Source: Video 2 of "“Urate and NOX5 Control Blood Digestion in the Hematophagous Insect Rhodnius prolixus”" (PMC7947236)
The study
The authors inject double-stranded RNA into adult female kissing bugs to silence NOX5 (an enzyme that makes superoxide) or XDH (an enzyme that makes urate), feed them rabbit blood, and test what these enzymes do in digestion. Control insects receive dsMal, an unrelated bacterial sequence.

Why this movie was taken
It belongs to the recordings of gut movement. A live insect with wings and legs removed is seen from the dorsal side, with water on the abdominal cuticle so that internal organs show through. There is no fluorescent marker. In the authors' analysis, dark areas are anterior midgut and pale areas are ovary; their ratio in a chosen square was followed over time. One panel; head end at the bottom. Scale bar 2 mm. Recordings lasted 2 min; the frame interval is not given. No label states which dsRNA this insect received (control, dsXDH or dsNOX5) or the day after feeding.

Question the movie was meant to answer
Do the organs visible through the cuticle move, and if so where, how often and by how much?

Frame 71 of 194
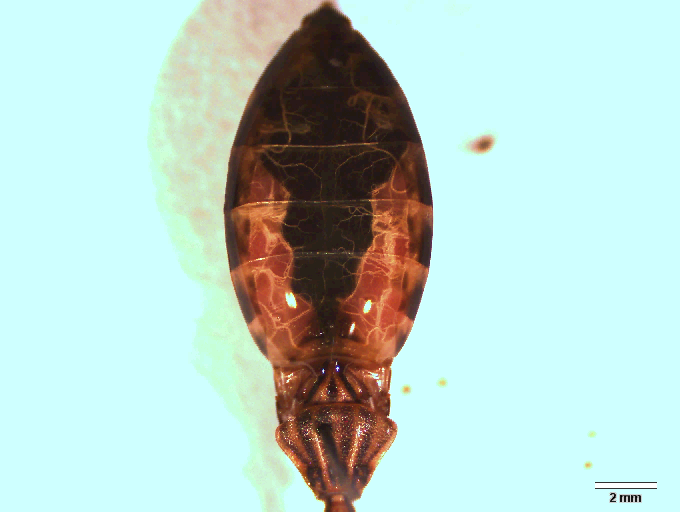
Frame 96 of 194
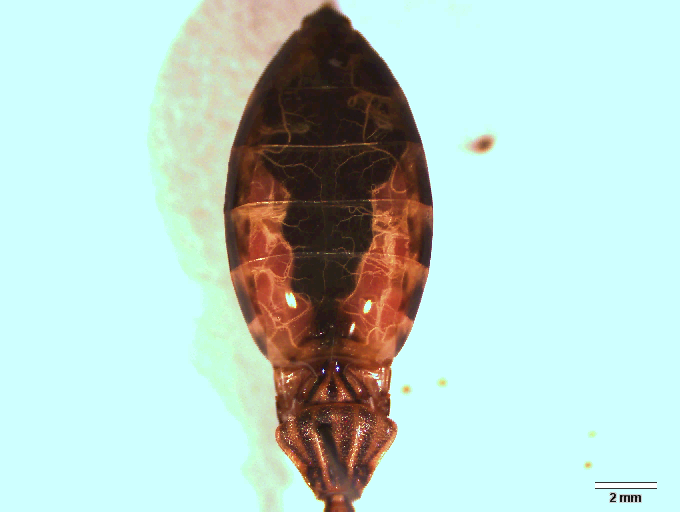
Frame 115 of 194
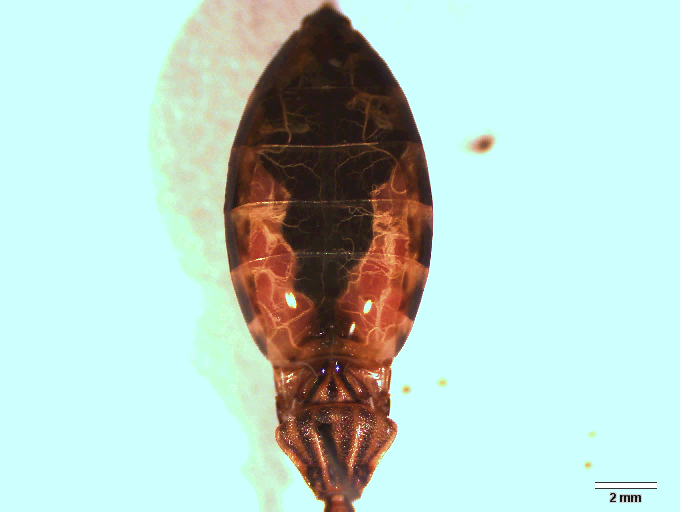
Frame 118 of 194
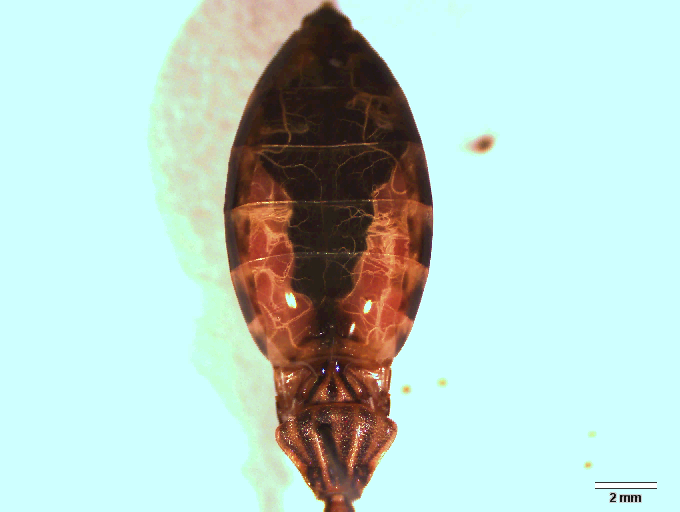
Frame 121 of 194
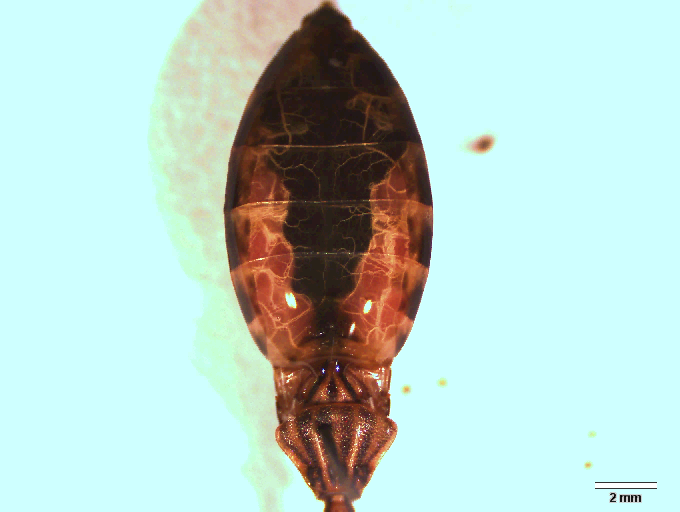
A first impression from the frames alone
The longest pause ends with a wave starting at the sac rather than the neck, like an escape beat from a backup pacemaker. From my frame-by-frame notes, waves 2, 3, 5, 6 and 7 pale the neck about three to four frames before the sac narrows. Waves 1 and 4 begin at the sac's front end, with the neck paling at the same time or slightly later. Wave 4 follows the longest interval (about 40 frames); the neck-first waves follow 21 to 34. The pause before wave 1 is unknown because the recording starts during it. Inference: a faster trigger in the neck normally leads, and a slower latent trigger at the sac entry fires when the neck fails, as in hierarchical pacemakers of other muscles. There is only one informative long pause, and neck paling is an indirect sign of contraction, so this is a hypothesis.

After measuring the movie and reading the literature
Gut waves sometimes start behind their usual trigger
In one blood-fed kissing bug, five of seven gut waves began in the narrow neck of the stomach and two began about 1.5 mm further back, with the neck moving afterwards; whether long pauses cause this is not established.

First, what could not be tested: whether long pauses cause the change of start site. That needs many pauses and a cut or cooled neck. This movie has one informative pause, and some measurements go against the idea.

The anterior midgut of this kissing bug is a blood-filled sac joined to a narrow neck behind the thorax. Waves narrow the sac and travel toward the tail. In a brightness map of every row against time, five of seven waves start in the neck and reach the sac 4.0-4.8 frames (2.5-3 s) later. Waves 1 and 4 start at the neck-sac junction, about 1.4 mm behind the front of the neck, and the neck pales afterwards. The two groups do not overlap. Whole frames show the same order: the junction is strongly pale for two frames while the neck is unchanged, and the cuticle stays still. Travel down the sac is the same in both kinds.

So the first reader's observation stands, in 2 of 7 waves of one insect. The backup-pacemaker reading is weaker. For it: wave 4 follows the longest of six known intervals (40 frames; chance one in six), and the neck was silent in that pause. Against it: a 34-frame pause still ended neck-first; lead does not shrink with interval among neck-first waves, and in the control it grows with interval, though that comparison is biased. After 85 s of stillness in Video 3 front and junction paled together, not junction-first. The steady 24-frame neck rhythm after wave 4 looks like a reset, but wave 1 was followed by 29.3 frames. A weak paling at the sac entry precedes most neck-first waves and not wave 4, so junction state differs too.

No other movie repeats a sac-first start (0 of 2); the control's neck cannot be seen. Peak times match Figure 2C, so this is very probably its NOX5-silenced example. One insect per treatment says nothing about NOX5's role in start site.

The source plots amplitude and frequency only. The nearest mechanism is latent rhythm in chick gut; random nucleation is a live rival; earlier Rhodnius work set local contractions aside. What is left as new is two wave start sites in a living kissing bug (0.85 for this insect). Pause-dependent escape stands at 0.22. That paling means contraction, and that it is conducted into the neck, are inferences.

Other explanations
1) Stochastic start site, no fixed backup: any recovered muscle can start a wave. For: Chevalier's simulation; neck intervals vary from 20.7 to 44.9. Against: five neck-first waves with leads all within 4.0-4.8. Probability 0.33.
2) Nerve, stretch or hormone trigger at the junction. For: the weak sac-entry palings precede most neck-first waves and not wave 4, so junction state differs. Against: correlation in one insect, nothing direct. Probability 0.25.
3) Both sites driven nearly together, or the neck passively paled by the sac. For: in wave 4 all neck rows pale almost at once, within about one frame (0.6 s) of the sac, and neck maps of waves 1 and 4 resemble each other most (0.78). Against: graded delay in wave 1; no second paling in neck-first waves. Probability 0.17. It would leave the sac-first start but remove forward conduction.
4) Imaging artefact. Against: cuticle still, no repeated frames. Probability 0.03.

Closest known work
PMC11903454 (opened, passages), nearest in mechanism: chick embryo caecum, latent slower rhythms suppressed and reset by a faster site, with the heart comparison made by its authors. Differs in animal, muscle and proof (cutting, tapping). 
PMC4405368 (opened, passages), nearest in organ: Rhodnius/Triatoma anterior midgut waves watched through the cuticle; counts only complete front-to-back waves and says local contractions, usually in segments II-III, were not recorded. 
PMC9465477 (opened, passages): nucleation from random depolarisation and refractoriness; supports rival 1. 
PMC2933646 (opened, passages): local junction contractions in fly larval midgut driven by DH31 cells. 
PMC7947236, source (opened): frequency falls after silencing. 
PMC8874353 (not opened): map of wave origins in chick gut. 
Montezano et al. 2018 was not found. 
Left as new: two wave start sites, neck and neck-sac junction, in one living kissing bug; I did not find this in 10 searches of open papers.

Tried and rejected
Hidden neck-only beats in the pause: none above z 3.4. 
Lead falling with longer interval: not seen in neck-first waves (rho -0.10) and opposite in the control (rho 0.74). 
Neck reset to a fixed 24 frames: holds after wave 4, fails after wave 1 (29.3). 
Different sac travel: 4.0 and 4.8 frames in waves 1 and 4 against 4.1-4.7 in the others measured, so only the start differs. 
Uncorrected Video 3 neck traces follow whole-field flicker (r 0.92); only corrected values used, third wave dropped. 
My first version gave the start as 2 mm behind the neck; the measured rows give about 1.4 mm, now corrected.

